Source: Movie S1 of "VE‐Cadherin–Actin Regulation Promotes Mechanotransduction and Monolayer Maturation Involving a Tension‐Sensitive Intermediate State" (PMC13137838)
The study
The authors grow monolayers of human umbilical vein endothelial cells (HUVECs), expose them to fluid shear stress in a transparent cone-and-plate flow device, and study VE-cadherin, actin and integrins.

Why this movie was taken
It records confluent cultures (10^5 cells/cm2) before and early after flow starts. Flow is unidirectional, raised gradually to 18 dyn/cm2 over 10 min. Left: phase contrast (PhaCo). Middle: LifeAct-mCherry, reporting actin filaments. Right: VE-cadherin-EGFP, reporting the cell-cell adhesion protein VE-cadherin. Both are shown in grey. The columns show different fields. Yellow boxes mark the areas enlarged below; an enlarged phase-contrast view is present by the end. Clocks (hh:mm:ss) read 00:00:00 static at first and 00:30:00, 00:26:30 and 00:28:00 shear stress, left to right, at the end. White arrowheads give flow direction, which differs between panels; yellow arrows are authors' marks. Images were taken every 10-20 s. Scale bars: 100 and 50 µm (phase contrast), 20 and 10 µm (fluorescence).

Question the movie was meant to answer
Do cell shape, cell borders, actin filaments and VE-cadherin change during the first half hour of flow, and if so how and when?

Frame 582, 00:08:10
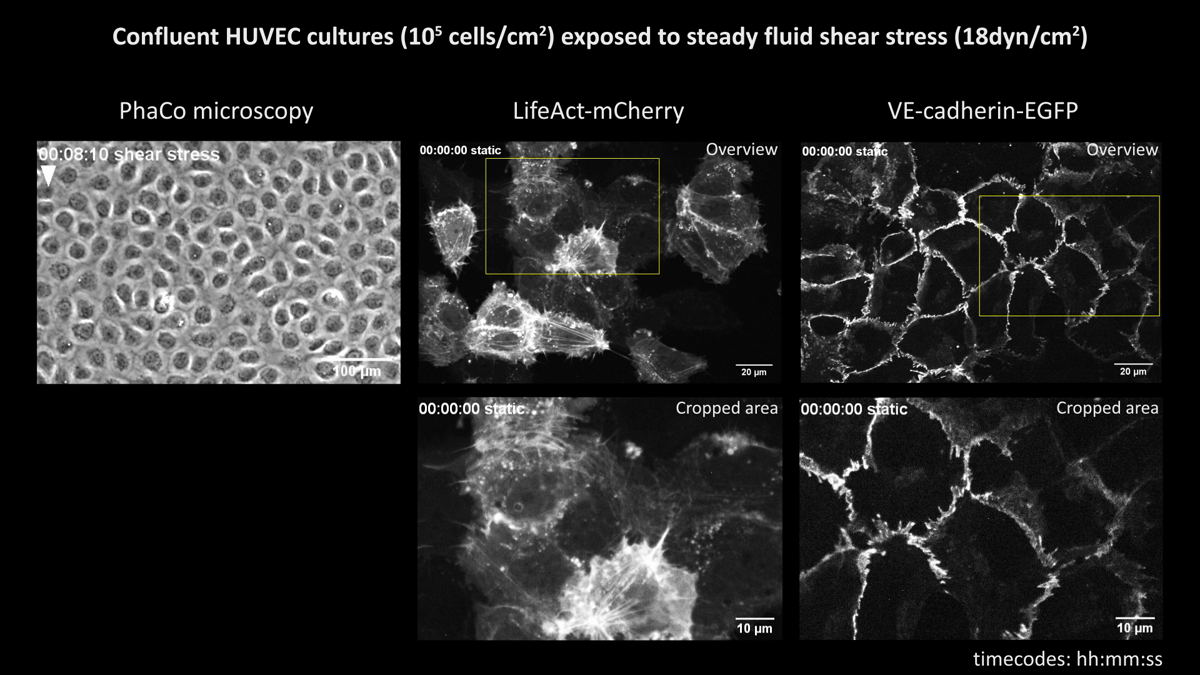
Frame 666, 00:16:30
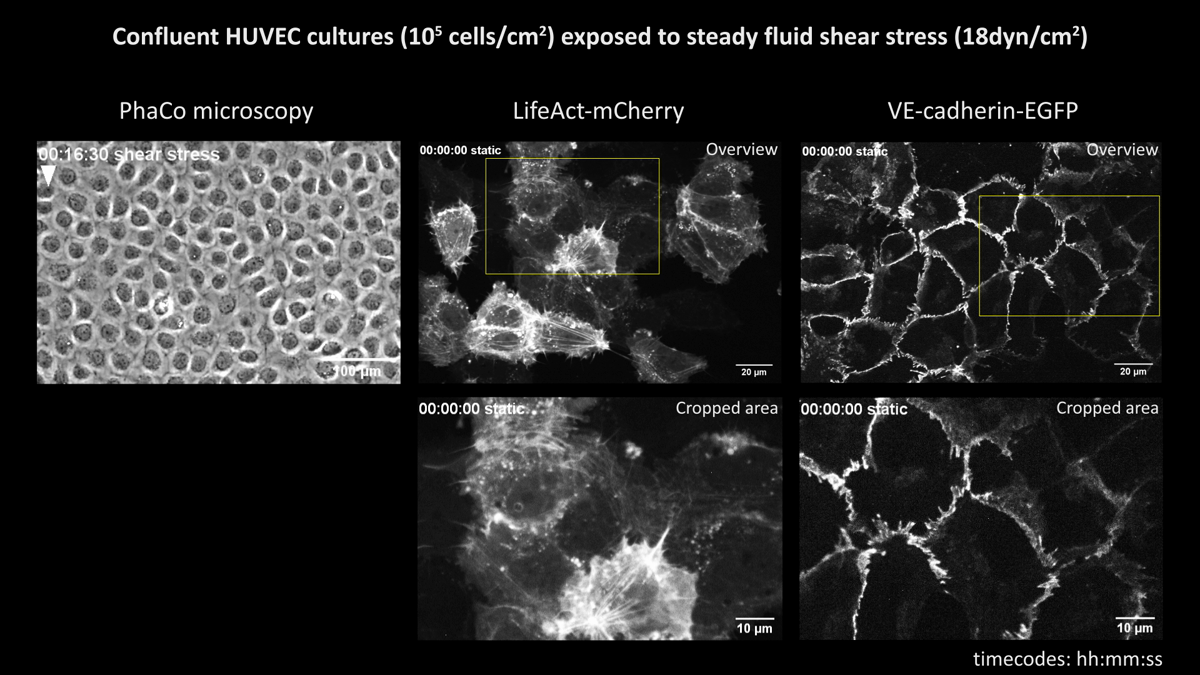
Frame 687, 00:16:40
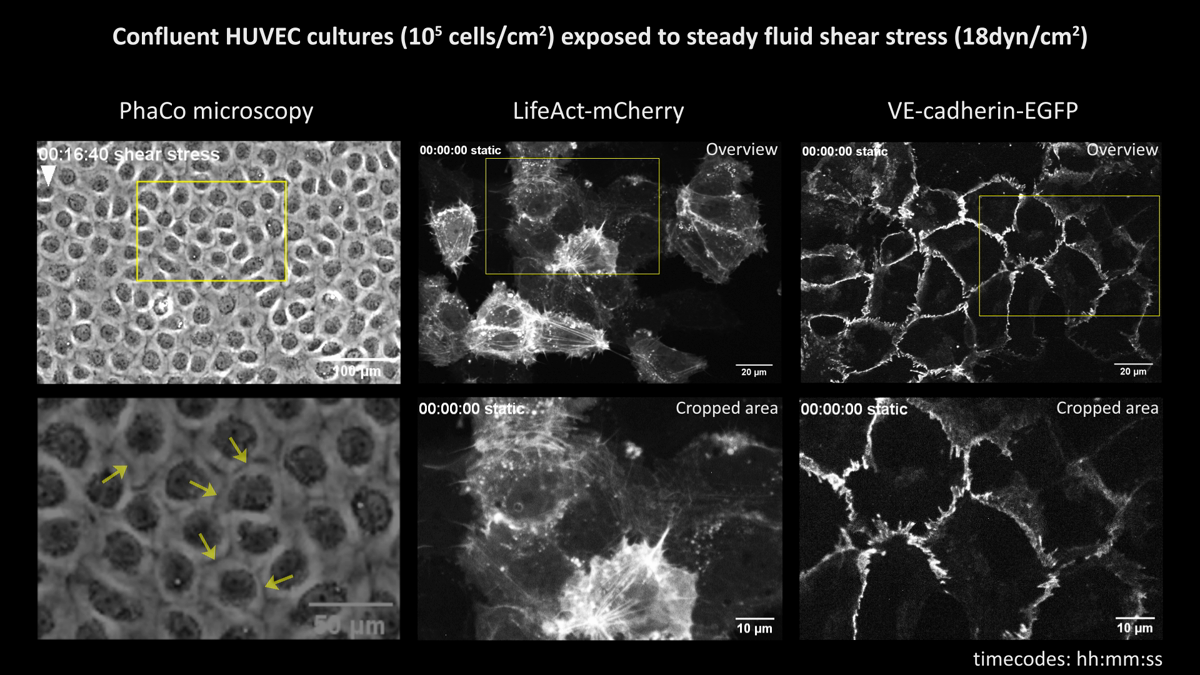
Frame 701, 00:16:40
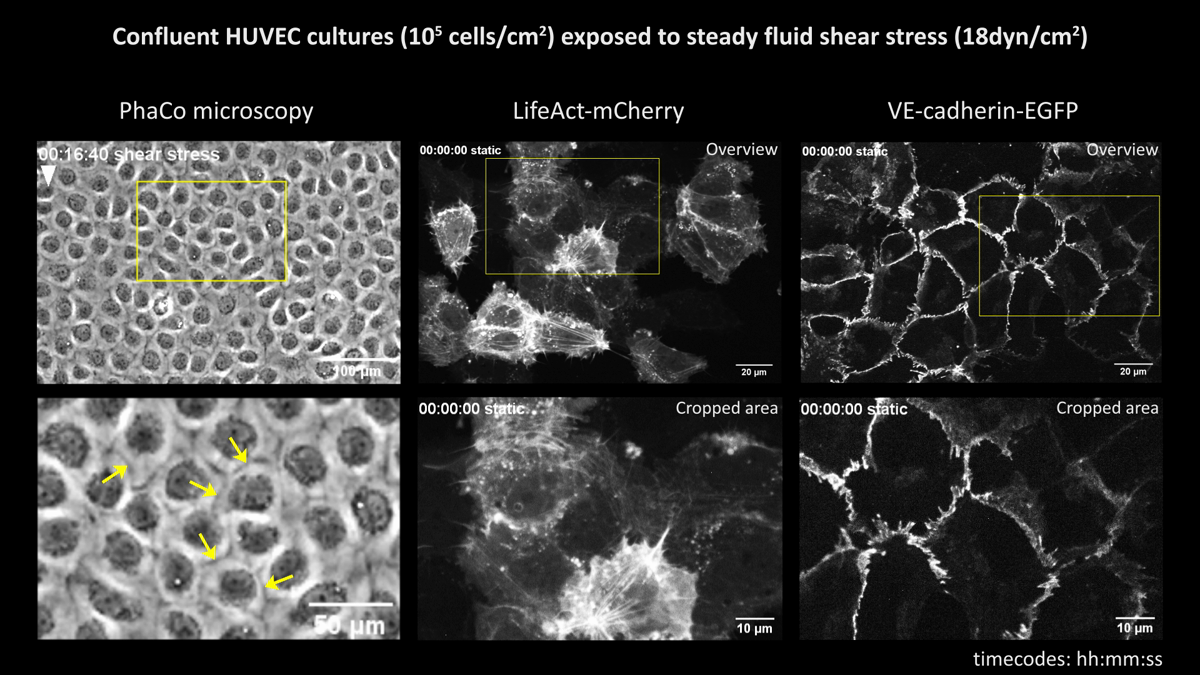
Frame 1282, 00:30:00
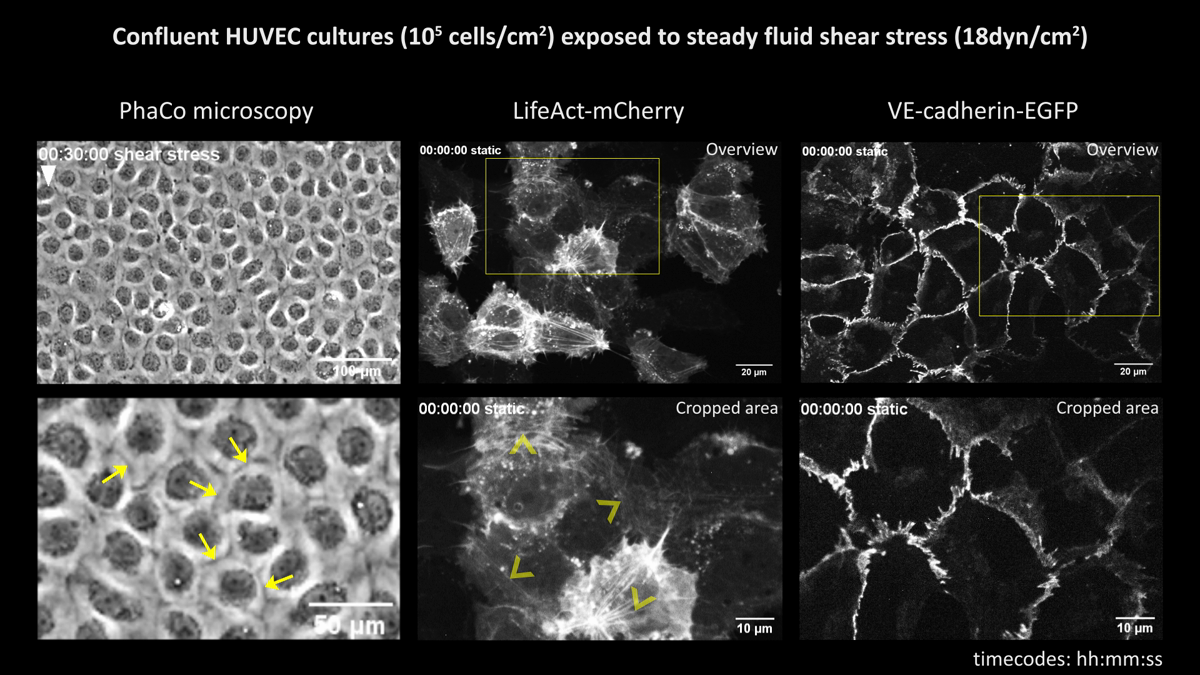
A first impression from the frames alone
Fine border lines gain a flow axis while nuclei and cell bodies have none. Seen: between 16:30 and 23:20 more of the fine dark lines run along the flow, and the bias persists to 30:00 (notes: about 32% within 30 degrees of flow before, about 48% late), while nuclei stay compact with no shared axis. VE-cadherin borders in another field show no such bias. Established: whole-cell alignment usually takes hours. Inference: overlapping margins, folds or trailing edges may register flow direction before the cell does, or drag may passively draw out the surface.

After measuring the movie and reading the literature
Flow-parallel lines appear before endothelial cells align
In one phase-contrast field, fine dark lines running along the flow become about four to five times more numerous by 26-30 minutes of flow while lines in other directions do not and the cells stay round; most lie where cell borders are expected, and what they are made of is unknown.

Over a confluent endothelial sheet, whole cells usually take hours to align with flow. In this one field, fine dark lines take up the flow axis earlier. The first reader's observation holds. What the lines are cannot be decided here: no membrane or matrix label, flow reversal, fixed focus or equal-length static control exists in these files.

A calibrated angle filter finds about 30% of strong dark ridges within 30 degrees of flow before flow and until nearly 12 minutes, and 47-52% at the end. A second filter shows why. Flow-parallel segments rise from 12-16 in static frames to 64-71 in four late frames, while cross-flow and diagonal segments stay at about 8-20. Cell bodies remain compact, with a slight drift in axis, and VE-cadherin borders in a different field show no bias.

Focus is the main caution. The first step coincides with a refocus at about 12 minutes, so onset is uncertain. The subsequent doubling occurs at nearly constant sharpness, and static frames are equally sharp, though possibly at another plane.

I first read the lines as surface strands dragged downstream over cells. Counting went against that. Lines on both sides of a cell body occur on 1-3 of 99-103 bodies; downstream ends advanced in 19 of 57 tracks and retreated in 13, while upstream ends extended upstream in 23. Earlier polarity tests were also negative. One thread does carry a bead that moves about 19 µm downstream, but that is one clear case.

Location tells more. Late flow-parallel segments lie near the borders expected from cell positions in 61 of 65 to 67 of 71, and the share of flow-parallel expected borders carrying a line triples from about 0.10 to 0.33, while cross-flow borders stay at 0.07-0.10. This favours margins or folds darkening selectively along the flow (0.45) over drawn-out strands (0.33). It is not proof: 75% nearness is expected by chance, static lines are equally near borders, and borders were inferred rather than imaged.

The paper reports that border contrast rises within 20 minutes but no direction preference in the passages read. Figures 3-7 and the upper part of Figure 2 show none by eye; its coherency measure stays low for over an hour, as does my coarse one. Supporting figures were unavailable, and the other movies lack phase contrast. The nearest paper opened, PMC4522708, shows flow-aligned VWF fibres on stimulated endothelium. What remains new is the early, direction-selective rise itself, in one field, cause untested.

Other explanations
(a) Surface or extracellular strands drawn out along the flow, perhaps settling in valleys between bulging cells: 0.33. For: one clear thread with a dark bead whose bead moves downstream from y=207 to 220 px (about 19 µm) between roughly 15 and 30 min; several inspected threads have beads at the lower end; 1-3 bodies are crossed. Against: no population polarity in checks or 41. A tracked second bead was not usable.
(b) Focus revealing pre-existing lines as the main cause: 0.14. For: the step at 12 min coincides with refocus, and focal plane is uncontrolled. Against: mainly one direction rises, and it doubles afterwards at nearly steady sharpness.
(c) Retraction fibres left by moving cells: 0.06. For: thread-and-bead look. Against: no clear trailing direction, and cells hardly move.
(d) Pixel-grid, compression or camera artefact: 0.02. Flow is vertical in the image, so this cannot be tested by rotation; but there is no horizontal counterpart, static frames in the same panel lack it, and features persist over minutes.

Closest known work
Opened (passages): PMC4522708. VWF strands from PMA-stimulated endothelium under about 5 dyn/cm2 assemble in the flow direction near the wall into fibres 1-6 µm thick. Same: flow-parallel strands on endothelium. Differs: stimulated vessels and identified VWF; here no stimulus is described for this movie, identity is unknown, and most lines lie near expected borders. What is left as new: a selective rise of unlabelled flow-parallel lines in a confluent sheet within half an hour, before cells align.
Abstract openings only, not opened: PMC3612042 and PMC4608722, ultra-large VWF strings anchored to endothelial cells; PMC9023195 and PMC9950420, swellings on retraction fibres, similar in thread-and-bead form but tied to migration; PMC11213468, caveolin-1 domains at the downstream cell end under continuous flow, a polarity not seen in my population tests.
The source paper (PMC13137838) already reports the general border-contrast rise. The literature search was narrow and openly licensed only.

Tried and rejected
My first reading (most added lines are surface strands drawn downstream across cell bodies, 0.65) is withdrawn: crossing counts 1-3 of 99-103 bodies and border nearness argue against it. 
A check: axes swapped and panel truncated; discarded. 
A check: dark-spot count follows focus; not used. 
A check: 3-16 strict beads per frame; tail contrast had no consistent up/down difference; 14 bead tracks gave 0.21 ± 0.16 µm/min downstream, 7 of 14 moving down. 
A check: no dark lines detected over eroded bodies in any frame, so the filter does not support crossing. 
A check: lower end darker in 62% of 232 late flow-parallel segments versus 64% of 56 static; the mean difference was larger in static frames; dark-feature displacement showed no downstream drift; second bead tracking hopped between features. 
A check: mean downstream-end speed 0.05 ± 0.05 px/frame, zero within error; static tracks (16) mostly shortened (9 retreating, 1 advancing), so late lines are longer-lived but not polar. 
A check: border nearness in static frames (56 of 61) is about the same as late.

